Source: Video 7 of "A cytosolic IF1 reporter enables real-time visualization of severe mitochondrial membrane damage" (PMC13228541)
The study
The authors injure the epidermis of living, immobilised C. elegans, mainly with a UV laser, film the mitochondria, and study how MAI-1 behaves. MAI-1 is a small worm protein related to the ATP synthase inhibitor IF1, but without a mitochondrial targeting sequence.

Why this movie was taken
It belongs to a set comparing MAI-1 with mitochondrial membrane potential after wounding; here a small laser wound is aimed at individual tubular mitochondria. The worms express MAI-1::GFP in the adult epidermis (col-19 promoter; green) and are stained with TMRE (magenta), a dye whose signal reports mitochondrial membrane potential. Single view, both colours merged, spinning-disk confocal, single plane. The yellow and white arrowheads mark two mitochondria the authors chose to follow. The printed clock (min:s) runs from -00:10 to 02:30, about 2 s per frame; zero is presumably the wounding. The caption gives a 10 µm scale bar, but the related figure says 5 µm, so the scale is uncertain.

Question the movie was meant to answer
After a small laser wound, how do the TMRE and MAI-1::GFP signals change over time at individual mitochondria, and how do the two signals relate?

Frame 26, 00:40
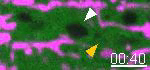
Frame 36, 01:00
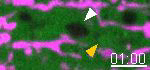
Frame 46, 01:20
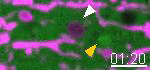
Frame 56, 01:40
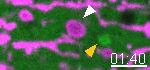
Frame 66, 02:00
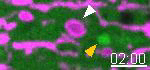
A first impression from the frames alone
Separate fragments begin to repolarise almost together after about 70 s of complete loss. Seen: three fragments separated by MAI-1-filled cytosol all lack TMRE until about 01:08, then all start to regain it within a few seconds (about 01:10-01:16), although their later rates differ greatly. Established: a permeability pore or calcium overload can be reversed when cytosolic calcium falls. Inference: a common trigger, such as a falling calcium or ROS signal after wounding, may license recovery, with each fragment's size and state setting the rate. Unresolved thin bridges, or dye re-equilibration after bleaching, could also synchronise the starts.

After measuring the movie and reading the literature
Three of five mitochondrial pieces recharge in sequence
In one laser-cut worm mitochondrion, three of five followed pieces stayed without visible electrical charge for about 70 seconds and then began to recharge within about 4 to 7 seconds of one another, but unrelated mitochondria near another wound often start that close together too, so a shared trigger is not shown.

First, what could not be tested: whether sister pieces of one mitochondrion start together more than unrelated mitochondria do. That needs many cut mitochondria, and only this movie cuts one. A substitute came out mixed. Near the larger wound of Video 1, 35% of triples of mitochondria (1902 of 5456, counted) begin recovery within 7 s of one another. In Video 6, where delays are longest, 0 of 20 do (six clean ROIs, 5 s sampling). The closeness seen here is therefore not clearly special.

What is seen is sound. A small laser wound strips TMRE from one filament within a frame or two. Of five pieces followed, three recover and two do not; those two fill with MAI-1. The three lie at cytosolic TMRE level from 30 to 60 s, then reach 10% of their plateaus at 69, 72 and 73-76 s. Registration is stable, and MAI-1-free holes show that the far and white bodies were in plane throughout; the small one is less certain. The starts form a close sequence, tied for two pieces at the 5% level. The white body waits at about a tenth of plateau until 78 s, so half-rise times spread over 10 s.

The cause is untested. Pieces that share a parent, a moment of damage and a neighbourhood could simply take similar times to reseal. Independent exponential pore closure (PMC9146742) would be this tight only about 1% of the time by my estimate, so delays must be narrow or shared. A common Ca2+ or ROS signal is possible: mean latency differs between three wounds (about 17, 72 and 185 s). But animal, wound size and distance differ too, spread within Videos 1 and 6 is tens of seconds, and two sisters never respond. Reconnection is also open: the gap beside the far piece brightens as it recovers, an intact branch beside the white piece dims, and the far-small gap stays partly dark in green. Against it, no piece clearly fills from one edge and the small one touches no polarised neighbour. Bleaching with refill does not predict a minute of flat signal. A slow rise below the display floor is not excluded.

The paper shows this sequence in Fig. 5D and plots the white-marked class in Fig. 5F, with recoveries switching on near 34 and 118 s; its time axis does not match this movie's white body well. The passages read do not compare sister fragments. The nearest outside result, synchronous flicker domains in myotubes (PMC4244163), is attributed to several mitochondria or connected networks. What remains new is the relative timing of three pieces in one wound: a real but small observation of a known kind.

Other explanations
1) Shared permissive signal such as falling cytosolic Ca2+ or ROS (about 20%). For: mean latency differs between three wounds (about 17, 69-76 and 185 s) by more than the spread within each; Fig. 5F shows steps near 34 and 118 s. Against: only one animal per wound, with wound size and distance confounded; wide spread within V1 and V6; no relation of onset to distance in V1 in a noisy test (rho -0.06, p 0.70); two sister pieces do not respond; no reporter.
2) Reconnection by thin bridges or re-fusion with polarised neighbours (about 17%). For: the gap between the far piece and its polarised left neighbour rises from 30 to 64 at 68-74 s, and the far-small gap stays partly dark in green at 0.84-0.96 of cytosol; an intact branch touching white falls from 134 to 105 at 70-86 s, the left neighbour declines too, though from before onset, and the lower edge of white is among its earliest pixels. Against: both bodies rise across their width rather than clearly from one edge (compression may flatten this); green in the small-white gap is back at cytosolic level by 10 s; the small piece touches no polarised neighbour.
3) Bleach and simple dye refill (<3%): predicts immediate refill, not about 35 flat frames.
4) Focus or drift (<2% for far and white; small is less secure).
5) Display floor: a slow earlier repolarisation could become visible late. This changes the meaning of 'onset' and is not excluded.

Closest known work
Nearest: PMC13228541 (source, opened): the same recovery of the white-marked mitochondrion and non-recovery of the yellow-marked one; left as new is only the relative timing of three sister pieces in this one wound.
PMC4244163 (opened in passages): CsA-sensitive reversible depolarisation in myotubes, with synchronous domains attributed to several mitochondria or connected networks; the nearest case of synchronous repolarisation, but photo-induced flicker rather than cut fragments.
PMC7044169 (opened in passages): reversible, Ca2+/MIRO-1-dependent fragmentation after wounding in this tissue; no repolarisation timing found.
PMC13655164 (opened in passages): wound-induced mitochondrial Ca2+ waves in this tissue; makes the Ca2+ rival plausible only.
PMC6856616 (opened in passages): laser damage depolarises filaments; one flicker recovers in about 7 s.
PMC9146742 (opened in passages): exponential pore-open times, used for the independence estimate.

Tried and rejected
Drift, focus change, repeated frames: none at onset. Cytosol-wide dye change: cytosol ROIs stay near 21-29 through onset. Filling from one edge: not clear, resolution-limited. Distance-ordered wave in V1: no correlation (n = 40, noisy automatic selection, later replaced by tracking; not retested for distance). V6 ROIs under the arrow and clock gave spurious steps. Sister-versus-non-sister comparison: no suitable data; substituted by the triple count from checks, which does not show that sisters are special.

